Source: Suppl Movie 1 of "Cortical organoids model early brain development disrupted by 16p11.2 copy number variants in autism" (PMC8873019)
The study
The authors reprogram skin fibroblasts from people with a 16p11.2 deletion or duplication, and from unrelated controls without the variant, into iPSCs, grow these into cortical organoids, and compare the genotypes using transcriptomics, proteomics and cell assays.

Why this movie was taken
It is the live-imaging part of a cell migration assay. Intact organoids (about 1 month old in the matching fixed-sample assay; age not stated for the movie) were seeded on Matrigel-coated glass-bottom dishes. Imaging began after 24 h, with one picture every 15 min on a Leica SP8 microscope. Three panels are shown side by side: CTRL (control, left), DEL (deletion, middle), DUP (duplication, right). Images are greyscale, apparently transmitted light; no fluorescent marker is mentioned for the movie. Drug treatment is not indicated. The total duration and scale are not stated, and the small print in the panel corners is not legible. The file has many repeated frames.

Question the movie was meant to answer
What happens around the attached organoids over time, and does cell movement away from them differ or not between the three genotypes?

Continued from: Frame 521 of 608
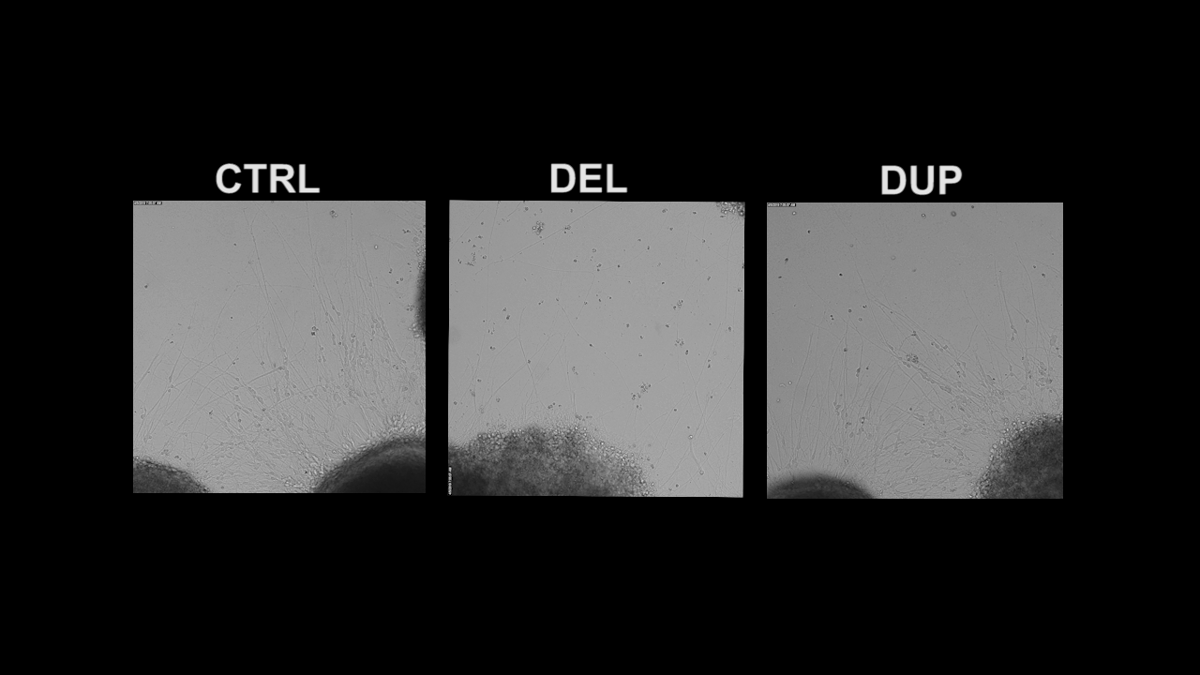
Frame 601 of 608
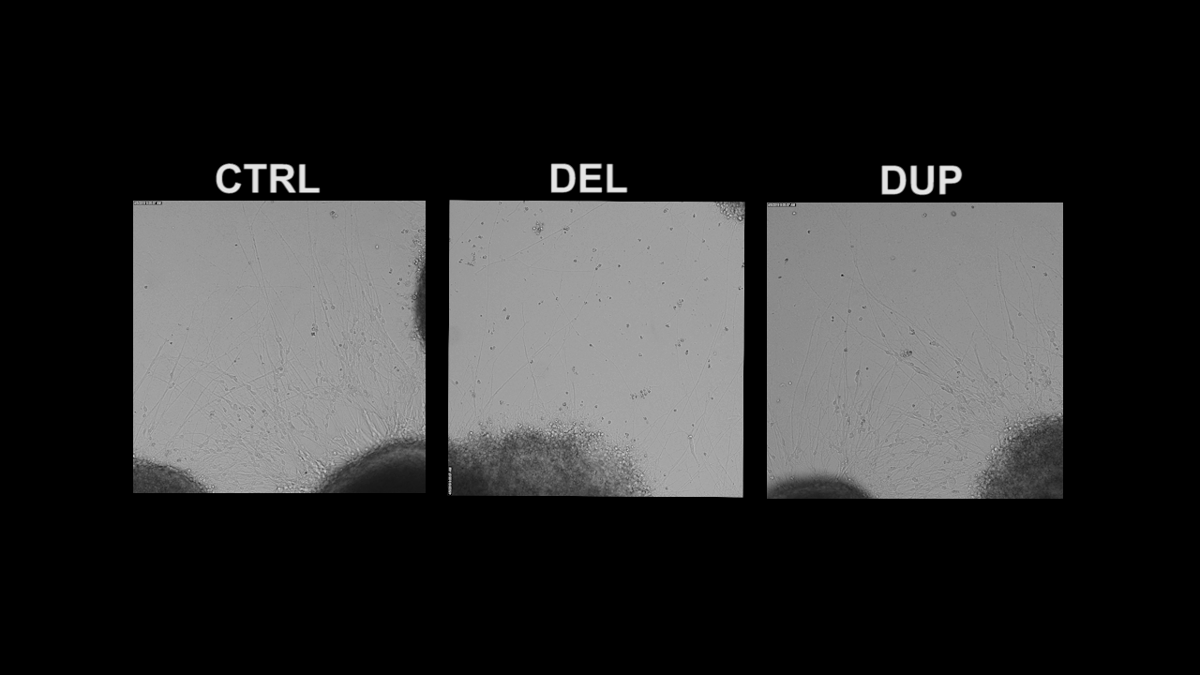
The large spindle cell in the deletion field pulls its body forward abruptly. Its rear, rounded at the last note, narrows into a thin trailing process within about one picture, and the cell body widens close behind the bright rounded body, where it then settles. Extending a process and then drawing the cell body after it resembles the two-step cycle of migrating neurons (PMC7490296), but other spindle cells move similarly and its identity is unknown. At the visible rim, rounded dark bodies become more scattered and hop between pictures without stretching along fibres, which fits shedding or loosening better than crawling. The fibres keep their angled contact, suggesting stable adhesion.

Control cells heaped at the organoid's edge seem to be drawn into the network: the bright mound lowers and gives way to thick, straight strands fanning from the same edge, as expected if rounded cells stretch as they leave. Flattening or shedding could also shrink the mound. The outermost control cells have nearly paused.

The leading duplication cell goes three to four widths farther along its bundle, now alone beyond the dark cluster, and fibres ahead reach deeper into open matrix. Exit from the deletion rim remains least, but one field cannot establish a genotype effect.

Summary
Cortical organoids on Matrigel first send out processes, probably neurites or glial fibres pulled by growth cones gripping laminin; cells then use these as tracks. Imaging began about 24 h after seeding. The file holds 61 different pictures for about ten frames each, so at one per 15 min it covers about 15 h, if none was left out.

Control and duplication organoids already carried halos at frame 1, and the deletion organoid a sparse fringe with a few longer fibres. Fibres lengthened in all three through frames 21–131. Single control cells stepped outward from about frames 71–91 and travelled steadily by 201; bodies then filled the middle halo by 361 and the outer halo by 441–601. A duplication clump stretched into a chain between 201 and 281, reached a dark cluster by 361 and passed it by 521, its leader still advancing at 601. The deletion fibres lengthened, bundled and met, but rim cells scarcely left. One large spindle cell entered that field from out of view and pulled its body forward around 521–551.

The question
The movie answers this partly. Attached organoids extend processes and bodies then follow along them, so outgrowth precedes most migration. Migration differs in these fields: roughly 17–24 cell widths from the organoids, detected bodies rose from about 8 to 58 in control and from about 5 to 23 in duplication, but only from about 4 to 10 in deletion, where fibre beads and loose bodies inflate the count. Duplication cells thus kept moving outward, though fewer reached this distance than in control. Deletion outgrowth was sparse from the start, not absent, and exit from its visible rim stayed minimal. Unequal starting halos, organoid sizes and crowding prevent a fair ranking. One field per genotype and no markers mean the movie illustrates a difference but cannot attribute it to copy number.

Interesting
First, the deletion organoid grew fibres throughout, but its cells scarcely followed. Outgrowth and movement of the cell body may be separately limited, or the fibres may simply be too few. RhoA is one candidate, but its direction is hard to predict, since loss of Taok2 lowers RhoA activation (PMC6756231) while inhibiting the RhoA pathway improved behaviour in Kctd13-mutant mice (PMC7805198). Confidence is moderate for the observation, low for the cause. Tracking labelled nuclei and neurites across many organoids, with viability dyes and RhoA inhibition, would test this.

Second, control and duplication fibres merged into thicker, straighter bundles as bodies aligned (201–601). In olfactory explants, adhesion zips axons together while tension tends to unzip them (PMC5478281), so adhesion is the likelier bundler here and tension may only straighten the strands; migrating cells may also do the bundling. Confidence is fairly high for bundling, low for causality. Laser-cutting bundles or blocking NCAM or L1 while tracking cells could separate these.

Third, the large spindle cell in the deletion field extended a process and then moved its body in one burst, so this matrix and these conditions do support migration. Confidence is high for the movement, low for what the cell is or where it came from. Neuronal, glial and mesenchymal markers with a wider field would tell whether deletion rim cells fail to migrate or only certain cell types do.

